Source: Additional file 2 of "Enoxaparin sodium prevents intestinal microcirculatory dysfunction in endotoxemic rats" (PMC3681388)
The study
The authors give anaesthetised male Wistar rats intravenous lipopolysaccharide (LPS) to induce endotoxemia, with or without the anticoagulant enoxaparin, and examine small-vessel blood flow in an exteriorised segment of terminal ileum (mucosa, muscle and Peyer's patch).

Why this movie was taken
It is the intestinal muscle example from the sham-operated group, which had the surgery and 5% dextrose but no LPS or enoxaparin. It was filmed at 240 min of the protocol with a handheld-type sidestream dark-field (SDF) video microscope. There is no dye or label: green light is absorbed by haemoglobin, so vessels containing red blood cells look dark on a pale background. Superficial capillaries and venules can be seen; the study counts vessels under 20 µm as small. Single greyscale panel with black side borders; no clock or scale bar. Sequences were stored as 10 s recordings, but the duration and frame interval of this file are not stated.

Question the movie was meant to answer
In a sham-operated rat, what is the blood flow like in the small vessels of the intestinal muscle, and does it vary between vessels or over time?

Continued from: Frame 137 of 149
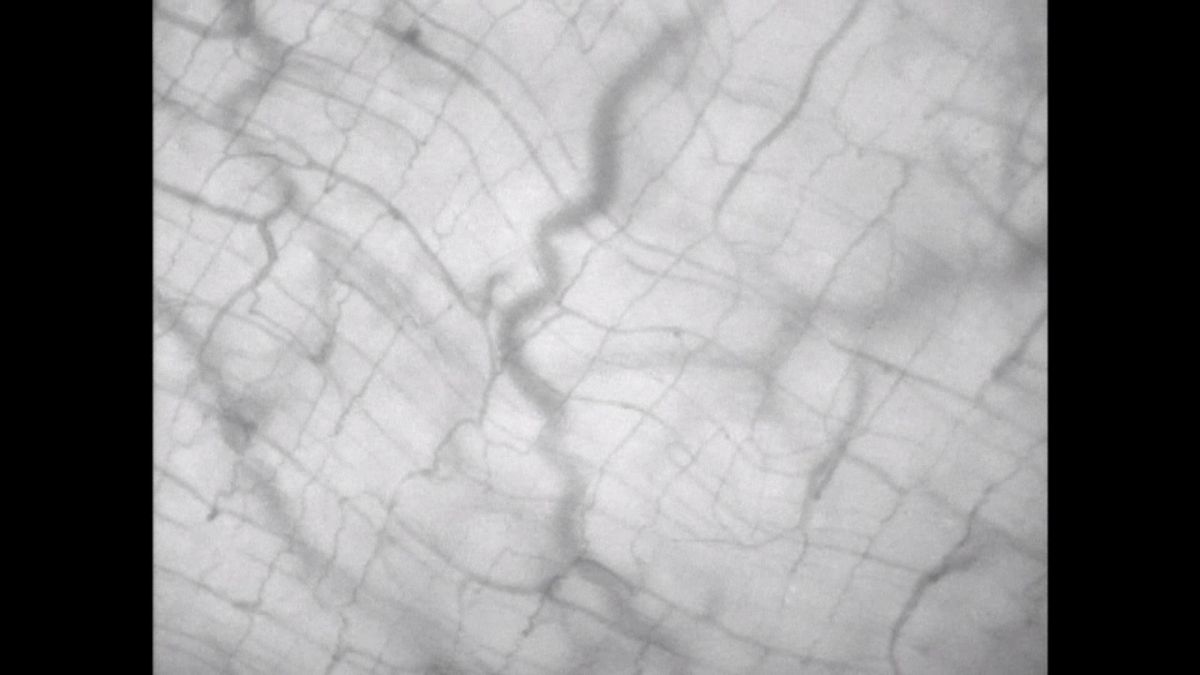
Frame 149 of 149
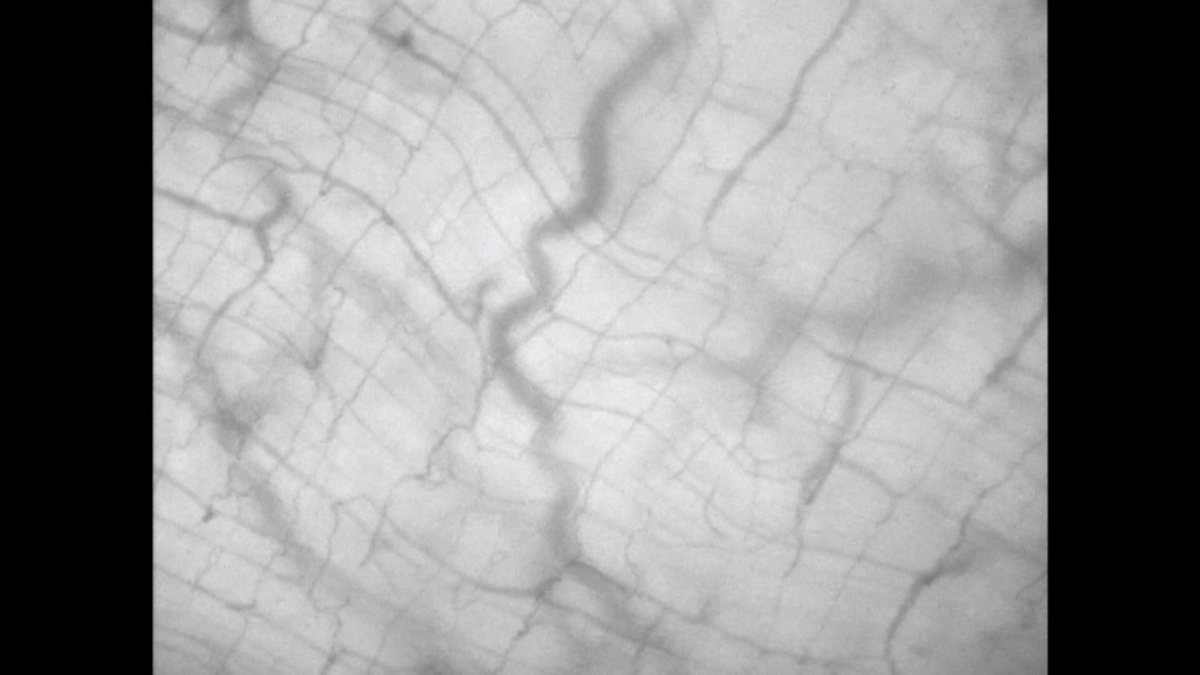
The muscle network ends with red cells still moving along the same routes. The run of plasma gaps continues up the straight vessel from the central vessel's bend to the last frames, at about 20-25 µm per frame on the assumed scale, and gaps pass down the diagonal capillary and several others at about frames 137-145.

The fine capillaries near the upper central vessel become traceable toward its bend, and one appears to continue across it. Gaps move along it through the bend and beyond, so this is an existing perfused capillary passing over the central vessel, not one newly recruited. Softer capillaries on the trunk side suggest that tilt or depth also changed.

The upper part of the wall on the trunk side shifts most and its lower edge least, shortening the distance between them by about 1-2%, while the spacing between the kinked and central vessels hardly changes. Weak smooth-muscle tone, tilt or uneven probe pressure could do this.

Overall, this sham muscle shows persistent filling and forward flow in every capillary where cells could be followed. Speed differs several-fold between vessels but changes little within each. Flow in the central vessel, in the deep trunks and in capillaries packed with cells could not be measured.

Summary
The ileal muscle coat receives oxygen through fine capillaries running in two crossing directions, probably along the longitudinal and circular muscle layers, with short cross-links between them. Red cells travel through them in columns separated by pale plasma gaps, and once the wall's motion is discounted these gaps can be followed in at least fifteen vessels of both sets. One long capillary delivers to the kinked vessel (frames 61-67), which is therefore probably a collecting venule. At least two fine capillaries carry gaps across the central vessel's upper bend without entering it (frames 70-80 and from 126). The central vessel's own flow direction was not measurable, so venule is a guess there.

From frame 1 to 149 the same routes stay filled, and the central and kinked vessels hold their width to within a few percent. Some capillaries fade briefly because plasma passes; broader changes in the deep vessels (frames 68, 118, 137) fit focus better. The wall jolts about every 17 frames (near 16, 32, 49, 67, 85, 101, 117 and 136), probably with breathing, and shows no clear contraction.

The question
Flow in the small muscle vessels is brisk and forward. Every vessel that could be followed kept one direction, with no reversal or lasting stop seen.

It varies strongly between vessels. On an assumed field width of about 0.9 mm (PMC12765483), gaps advance about 20 µm per frame in the slowest vessel, 40-45 in many, and 75-105 in the fastest. If the 149 frames hold the full 10 s recording, these are roughly 0.3, 0.6 and 1.1-1.6 mm/s; neither scale nor frame interval is stated. For comparison, resting capillaries in a rat skeletal muscle averaged 0.24 mm/s (PMC8087980).

It varies little over time within a vessel: speeds mostly stay within about a third of each other, close to measurement error. What does vary is red-cell content, as with the long gap and dense column at frames 61-67 and the run of gaps after frame 126. Vessels packed with cells, and the large vessels, remain unmeasured, so the share of perfused vessels is unknown.

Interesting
1. Neighbouring capillaries differ about fourfold in speed, and the difference lasts. Path length, width and pressure drop could set this in a healthy network. The difference is clear; its cause is a guess. Measuring diameters, lengths and pressures along each path, or relaxing arterioles with a topical dilator, would test it.

2. A stream crossing the central vessel slows by about half in the thicker vessel beyond, then, after frame 126, carries many more plasma gaps at nearly unchanged speed. This suggests that red-cell supply to a path can change separately from its flow, probably through uneven splitting at a branch upstream. The gaps are clear; the upstream cause is out of view. Labelled red cells followed through that branch would test it.

3. The wall's regular jolts probably come from breathing, yet distances along the central vessel also shorten gradually by about 5% over the recording. Weak muscle tone, tilt or probe pressure could do that; confidence is low. Strain mapping with simultaneous recording of breathing, muscle electrical activity and probe force would separate these.

